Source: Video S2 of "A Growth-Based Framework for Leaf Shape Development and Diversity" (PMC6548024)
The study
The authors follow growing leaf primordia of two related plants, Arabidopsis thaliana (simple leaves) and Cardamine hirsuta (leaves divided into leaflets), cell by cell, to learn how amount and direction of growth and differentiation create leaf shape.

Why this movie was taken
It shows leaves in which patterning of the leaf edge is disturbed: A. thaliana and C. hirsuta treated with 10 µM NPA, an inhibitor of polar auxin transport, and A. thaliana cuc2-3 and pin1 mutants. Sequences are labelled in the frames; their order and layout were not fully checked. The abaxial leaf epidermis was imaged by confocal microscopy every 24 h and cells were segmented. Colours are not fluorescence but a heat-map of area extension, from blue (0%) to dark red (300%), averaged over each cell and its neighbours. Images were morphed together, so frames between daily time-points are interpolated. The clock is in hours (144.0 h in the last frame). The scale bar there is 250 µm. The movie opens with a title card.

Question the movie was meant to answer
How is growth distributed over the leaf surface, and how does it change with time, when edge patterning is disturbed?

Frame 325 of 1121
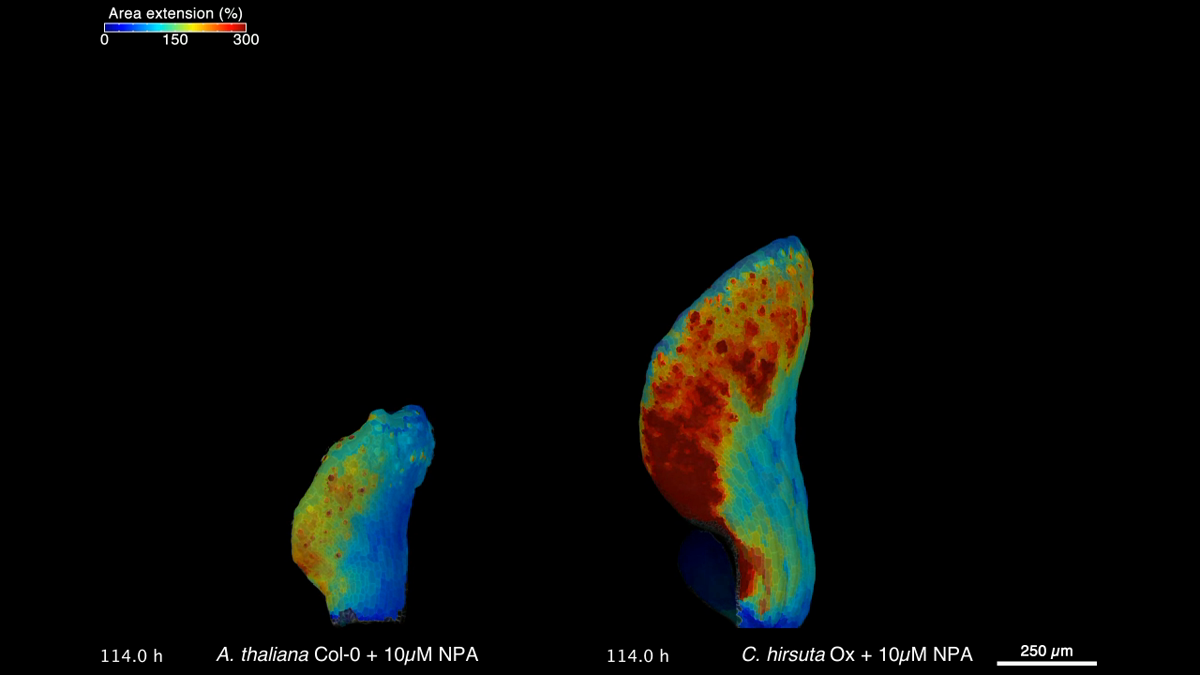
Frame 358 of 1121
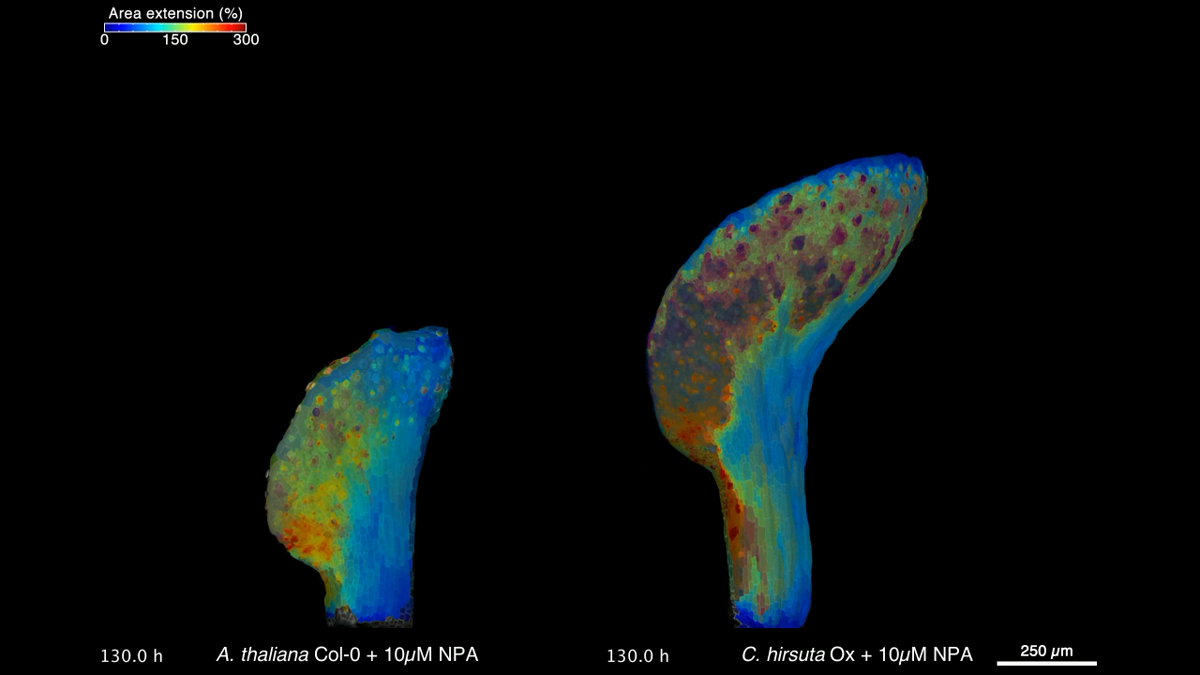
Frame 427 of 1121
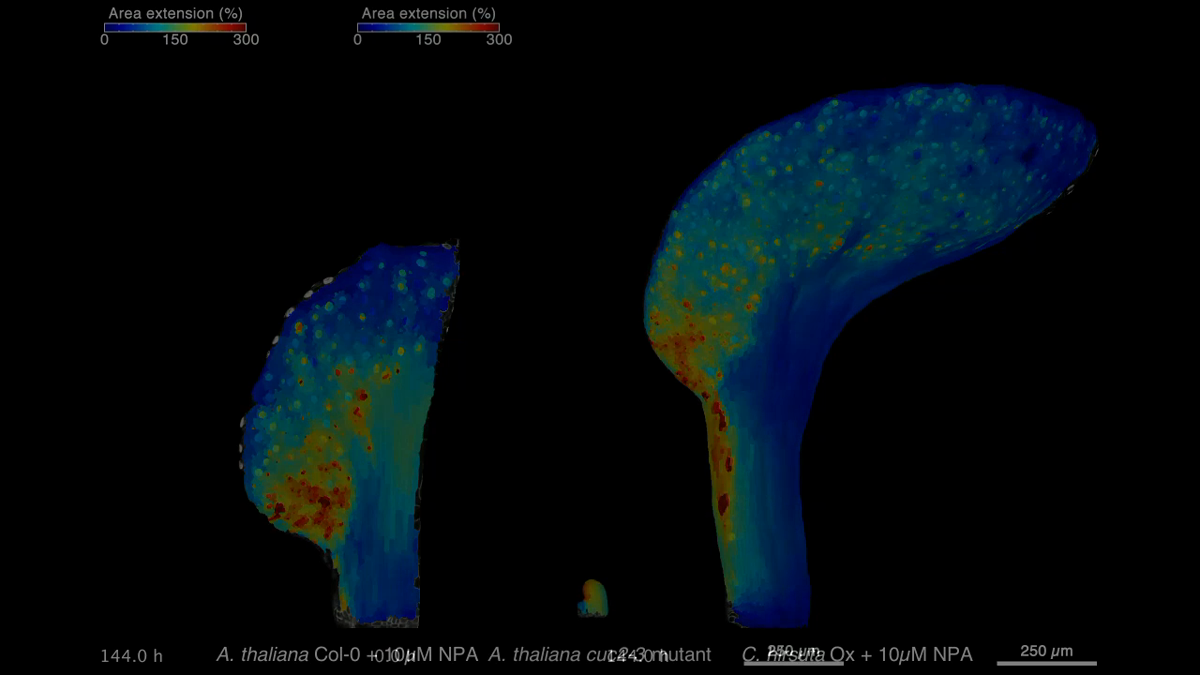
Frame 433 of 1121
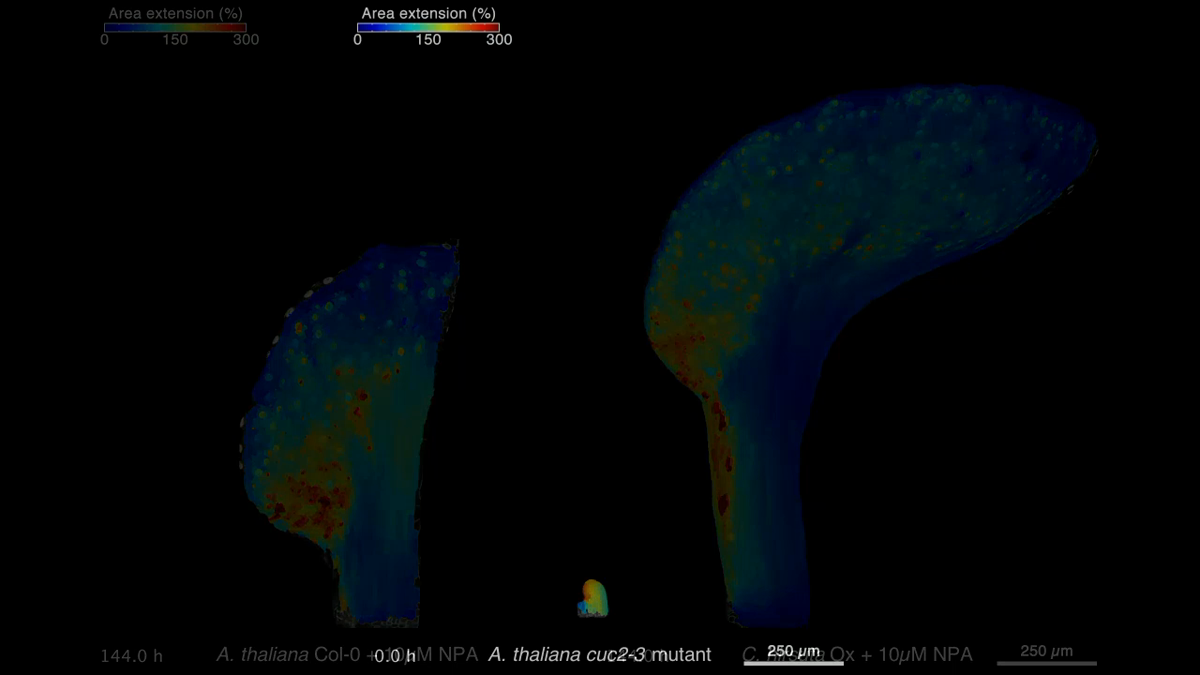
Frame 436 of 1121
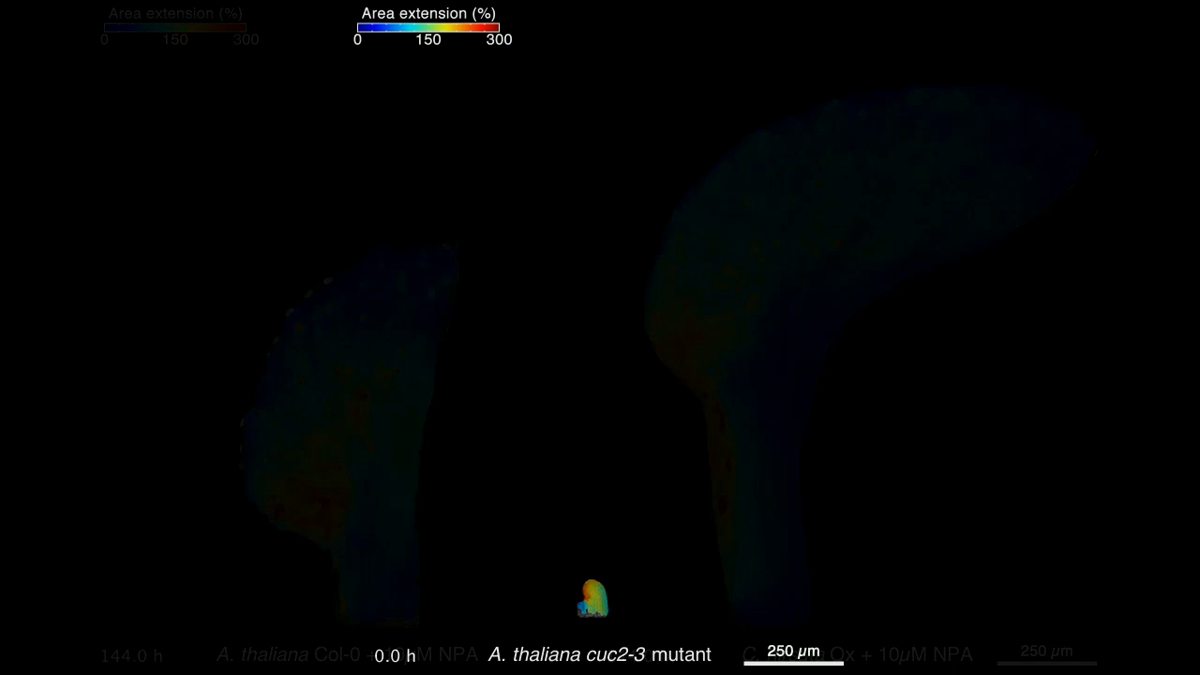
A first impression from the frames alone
Patches that grew fastest one day may become slow islands the next. The 120 h map shows compact patches near or above 300% among slower distal cells. During the blend (frame 358) some of these look darker and more purple than the grey around them, as expected if a high value is giving way to a very low one. The 144 h map then shows a few isolated very slow patches in roughly the same distal region. If the cells match, this is local growth reversal. Growth fluctuations that average out over time are known from sepals; local compensation or abrupt patch-wise exit from expansion would be other causes. The spatial match is by eye. Cells merged by mistake at 120 h would give the same high-then-low signature, and blending of the two maps alters the apparent tone.

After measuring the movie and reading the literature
A few fast-growing leaf spots slow next day
In one drug-treated Cardamine leaf, 6 of 11 slow-growing spots in the outer blade lie where growth had been near the top of the scale the day before, but this was seen in one leaf on one day and a measurement error on the shared day could produce it.

The tests that would settle this could not be run: the movie contains no lineage tables and does not resolve cell outlines inside the patches. What follows is a spatial match between two maps of one leaf.

The leaf is a NPA-treated Cardamine primordium whose distal blade is leaving rapid growth; distal values fall from about 209% to 69% between the 120 h and 144 h maps. Did the fastest patches become the slowest?

The colour change that suggested it is not evidence. Frames between daily images are cross-dissolves, reproduced by a linear mix of the two end maps with R2 of 0.94 or more. Dark red mixed with ordinary blue is purple; yellow mixed with the same blue is grey-green.

The undissolved maps give limited support. Carried back along the morph, 9 of 19 slow islands lie on tissue that read 274-300% the day before and 10 of 19 do not. The enrichment is distal: 6 of 11, where about 12% of the area is dark red. Farther down it is 3 of 8, where about half the tissue is saturated, so nothing is enriched. Against placements matched for local growth, 16 islands have higher prior growth on average (p=0.003), though only 9 of 16 are above zero. Distal residual correlation is about -0.2.

Several measurements go the other way. Dark-red tissue as a whole grows next day at the same median rate as the rest, 74 against 73. The mid blade, and the leaf under a wider mask, have positive correlations. The first, poorer colour inversion weakened the distal effect. The mirror test on fast islands is negative. The distal limits were chosen after looking.

It does not repeat. Six other leaf/interval sequences, including two wild-type Cardamine intervals and the same leaf a day earlier, all show positive correlation: local growth persists. Only pin1, with two islands, resembles the finding.

Two causes stay open. Cells or clones may expand and stop early; the unaveraged Fig. S3B shows isolated fast cells near these positions, and S3F and S3H hint by eye at low division and larger size. Or the 120 h area was overestimated there: it enters the two intervals with opposite effect, and a merge would also look large and undivided. Absence elsewhere fits both.

Arabidopsis leaf cells are already known to change growth rate over time (Elsner 2012, via), with stomatal differentiation a source of variability. The source paper plots both days but, in the passages read, does not compare them. Growth over 96-144 h, which does not use the 120 h area, and the 120 h segmentation of these spots would decide.

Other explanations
(1) Shared-area error at 120 h, about 40%. The 120 h cell area is the numerator of one map and the denominator of the next, so merged cells, a wrong outline or a bump in the curved mesh gives high-then-low. FOR: found only in this leaf and interval; large low-division cells are what a merge would look like. AGAINST: a simple boundary shift should partly cancel under neighbour averaging, and parent relations were assigned manually; neither excludes a merge or a mesh bump. Untested.
(2) Chance, post-hoc region choice or morph misplacement, about 12%. FOR: cut-offs chosen after viewing, weaker under the first inversion, no enrichment at y 230-300, warp is not lineage. AGAINST: matched placement p=0.003.
(3) Blend artefact alone, about 3%. It explains the purple tone but not a match between two unblended key maps.
(4) General growth fluctuation that averages out: a negative correlation would be expected across leaves; 0 of 6 other sequences show it.

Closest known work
Nearest opened: PMC4157614 (passages), a review reporting Elsner et al. 2012: neighbouring Arabidopsis leaf epidermal cells differ strongly in growth rate and often change it over time. Same: cells changing growth rate from one interval to the next in a leaf epidermis. Differs: Arabidopsis, no NPA, not specifically the fastest becoming slow. The original PMC3310487 could not be opened.
PMC10097589 (passages): review reporting Le Gloanec et al. 2022, stomatal differentiation drives growth variability and neighbours buffer it. Original not found, not read.
PMC10680605 (passages): growth rates in sepals average out over three days; cites trichomes growing fast and then slow. Differs: sepal.
PMC6211367 (passages): leaf growth and division tracking; no reversal in the passages read.
PMC13319952, PMC12132203, PMC5769632: abstract openings only.
Left as new: only the setting, six distal spots in one NPA-treated Cardamine leaf.

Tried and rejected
First colour inversion by RGB distance fitted poorly (distance about 43) and gave a weaker effect; replaced by a hue-based one. Mirror test on fast islands: negative. Cell outlines inside patches could not be resolved at about 2 um per pixel (from the scale bar), so a merge could not be checked. Matching to Fig. S3 at 7 DAI inconclusive. mmc6 viewed, not measured.

